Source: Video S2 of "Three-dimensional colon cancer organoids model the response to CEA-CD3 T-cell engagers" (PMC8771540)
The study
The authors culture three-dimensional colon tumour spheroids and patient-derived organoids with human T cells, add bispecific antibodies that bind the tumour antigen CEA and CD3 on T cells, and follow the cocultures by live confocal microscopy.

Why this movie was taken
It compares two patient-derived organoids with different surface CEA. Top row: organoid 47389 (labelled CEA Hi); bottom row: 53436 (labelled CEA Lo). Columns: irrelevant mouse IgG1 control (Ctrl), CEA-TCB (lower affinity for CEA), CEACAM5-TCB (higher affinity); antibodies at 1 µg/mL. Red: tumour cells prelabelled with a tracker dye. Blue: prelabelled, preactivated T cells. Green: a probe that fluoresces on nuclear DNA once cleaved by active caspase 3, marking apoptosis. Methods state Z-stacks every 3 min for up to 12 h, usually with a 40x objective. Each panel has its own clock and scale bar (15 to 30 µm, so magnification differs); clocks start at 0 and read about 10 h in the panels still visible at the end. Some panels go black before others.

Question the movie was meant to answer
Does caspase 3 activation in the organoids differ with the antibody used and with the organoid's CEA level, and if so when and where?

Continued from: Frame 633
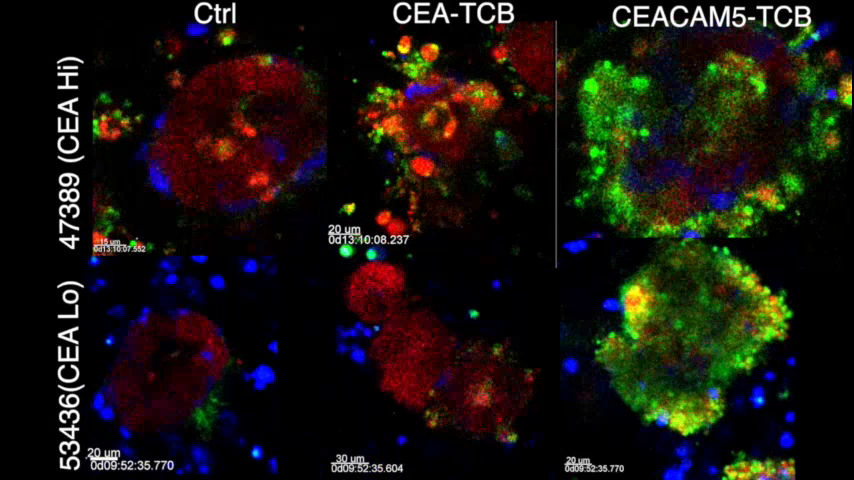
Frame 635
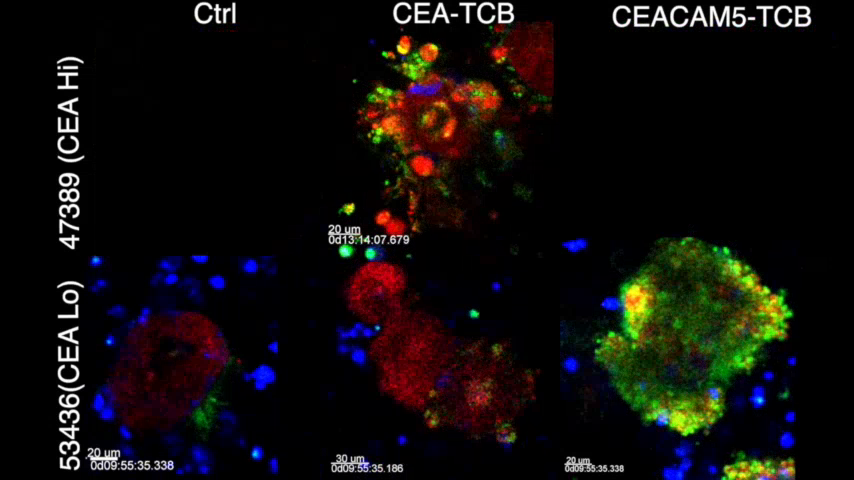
The surviving cocultures hold their state over these 3 to 4 min, while the control and CEACAM5-TCB recordings of 47389 have ended. Their blank panels are not cell loss: the control epithelium was last seen largely intact, and the CEACAM5-TCB organoid was only partly apoptotic with its signal still rising, so whether its remaining negative epithelium would have died is unknown.

In CEA-TCB-treated 47389, a T cell stays flattened on the upper margin beside the tracker-labelled ring and its caspase 3-positive core, without new caspase signal next to it. A T cell also stays against a strongly caspase-positive flank of CEACAM5-TCB-treated 53436, but those cells were already dying. Control 53436 epithelium remains largely caspase-negative, and CEA-TCB-treated 53436 mostly so, apart from its ragged edge.

The 53436 clocks have reached only about 9 h 55 min, against more than 13 h for 47389. That covers the onset of spreading death in CEACAM5-TCB-treated 47389, from roughly 8 h, but not its larger rise after 10 h, so slower killing in CEA-TCB-treated 53436 cannot be excluded.

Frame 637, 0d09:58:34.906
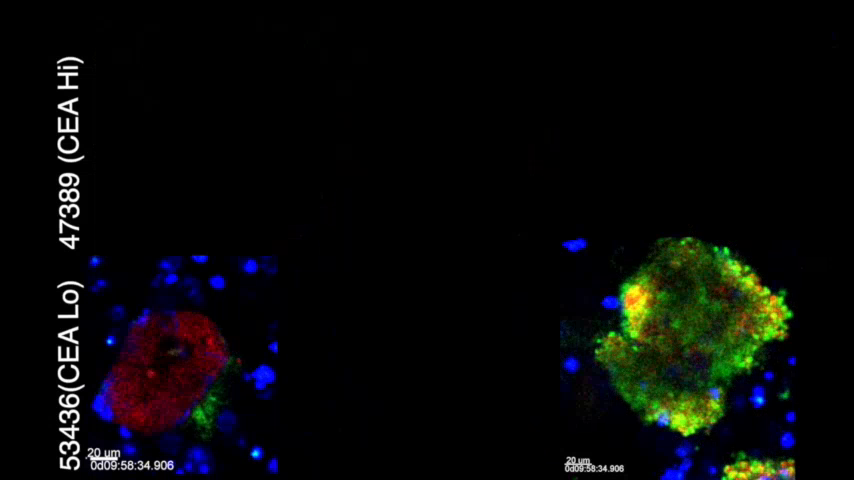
The two remaining 53436 cocultures hold their state over these 3 min, and both CEA-TCB recordings have now ended, so their blank panels say nothing about cell survival. Control 53436 keeps a tracker-labelled epithelium around a small lumen, with caspase 3 signal still mainly outside one flank. Its tracker dye brightens throughout while T cells along its margins become clearer, which fits a focal shift better than sudden recruitment. CEACAM5-TCB-treated 53436 stays broadly caspase-positive, its T cells almost unmoved at and around the dying rim.

Across the movie, the best evidence for bispecific killing is the delayed, spreading apoptosis in CEACAM5-TCB-treated 47389, which its T-cell-contacted control lacked. CEA-TCB-treated 47389 was caspase-positive from the start, but its signal about doubled and one focus appeared minutes after a T cell arrived. In CEACAM5-TCB-treated 53436 the signal also grew from an already positive rim, while the control's faded. CEA-TCB-treated 53436 stayed mostly negative while in view, with late specks on a ragged edge. With one field per condition, unequal starting death and unequal T-cell numbers, affinity and CEA density cannot be cleanly separated here.

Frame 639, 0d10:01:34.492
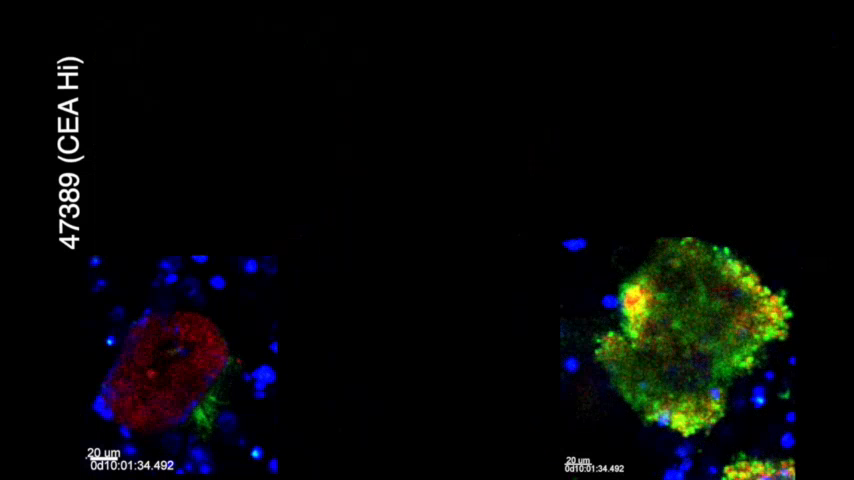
The two remaining 53436 cocultures show no new killing over these 3 min. In the control, the tumour epithelium stays continuous around its lumen, and its tracker dye dims slightly after the recent brightening. That reversal supports focal drift over dye loss. Caspase 3 signal remains outside one flank, where it looks streaky rather than nuclear, so it is probably dead-cell debris. T cells lie along both long flanks and a trace of T-cell dye sits in the lumen, yet the epithelium beside them stays caspase-negative. A few free T cells carry caspase signal, so some effectors are probably dying without the bispecific.

CEACAM5-TCB-treated 53436 keeps its broad caspase-positive rim and core. Its T cells barely move, but neither do most in the control, so staying put over a few minutes does not show CD3-driven arrest here. The organoids differ clearly in final state, but their unequal starting death still limits how much of that can be credited to the antibody.

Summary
Each bispecific can link CEA on tumour cells to CD3 on T cells and provoke killing. T cells mostly searched and touched reversibly, entering or overlying the epithelium even with control IgG. In CEACAM5-TCB-treated 47389, T cells stayed associated by about 1 h while the epithelium remained largely caspase-negative. Caspase 3 signal appeared among luminal cells and locally at the margin by about 4 h. T cells clustered around 5 h 50 min and dispersed by 7 h 30 min. Apoptosis then spread from about 8 h along the flank they had crawled over: caspase-positive share of that region rose from about 9% at 7 h 30 min to 50% at 11 h and 71% at 13 h 10 min, still rising. CEA-TCB-treated 47389 was ragged and caspase-positive from the start; its signal about doubled by 11 h, and one new focus appeared 4–8 min after a T cell reached an edge lobe. Control 47389 stayed largely intact despite contacts, with only 1–2% caspase-positive area late on.

On its own slower clock, CEACAM5-TCB-treated 53436 went from a caspase-positive rim to signal overlapping tumour dye by 4 h 23 min and broad positivity by 9 h 30 min. Control 53436 signal lay mostly outside the epithelium and faded by about three quarters. CEA-TCB-treated 53436 stayed mostly negative, but one organoid turned ragged from about 4 h and gained edge specks from about 7 h.

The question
Partly. Caspase activation differs with antibody: CEACAM5-TCB gives the strongest late signal in both organoids, at the margin, flank and lumen of 47389 and throughout the rim and core of 53436 (compare 0 h with 13 h 10 min on the 47389 clock, 9 h 31 min for 53436). Under CEA-TCB, CEA-high 47389 gains caspase signal while CEA-low 53436 stays mostly negative, as CEA dependence predicts and as reported for CEA-TCB in other colorectal organoids [PMC6463631]. But 47389 was already positive at clock zero, so early killing before filming and antibody-independent damage cannot be told apart. One field per condition, unequal T-cell numbers and focal drift prevent a firm ranking by affinity or CEA level.

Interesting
1. In CEACAM5-TCB-treated 47389, apoptosis broadened after the T-cell cluster dispersed, whereas one CEA-TCB contact was followed by caspase signal within minutes. The slow spread could reflect slow caspase activation, accumulated sublethal hits [PMC8410835] or cytokine-driven bystander death [PMC11967296]. The sequence is moderately certain, its cause is not. Track contacts and calcium per cell in 3D, with perforin inhibition or IFN-γ/TNF blockade.

2. Death in that organoid was patchy: much epithelium stayed negative despite overlying T cells. CEA varies between cells in many colorectal organoids [PMC6463631], or it may be confined to the luminal surface, hidden from outside T cells. This is a guess here, since CEA is not labelled. Stain CEA and polarity markers after imaging, and compare everted organoids.

3. Some T cells carried caspase signal, including beside control 53436 and CEA-TCB-treated 47389, where one turned brightly positive during filming. Activation-induced death or handling could shrink the effector pool independently of bispecific. Overlap is fairly convincing for isolated rounded cells, but the cause is unknown. Compare T cells alone, with organoids, and with each antibody, using annexin V and Fas blockade.

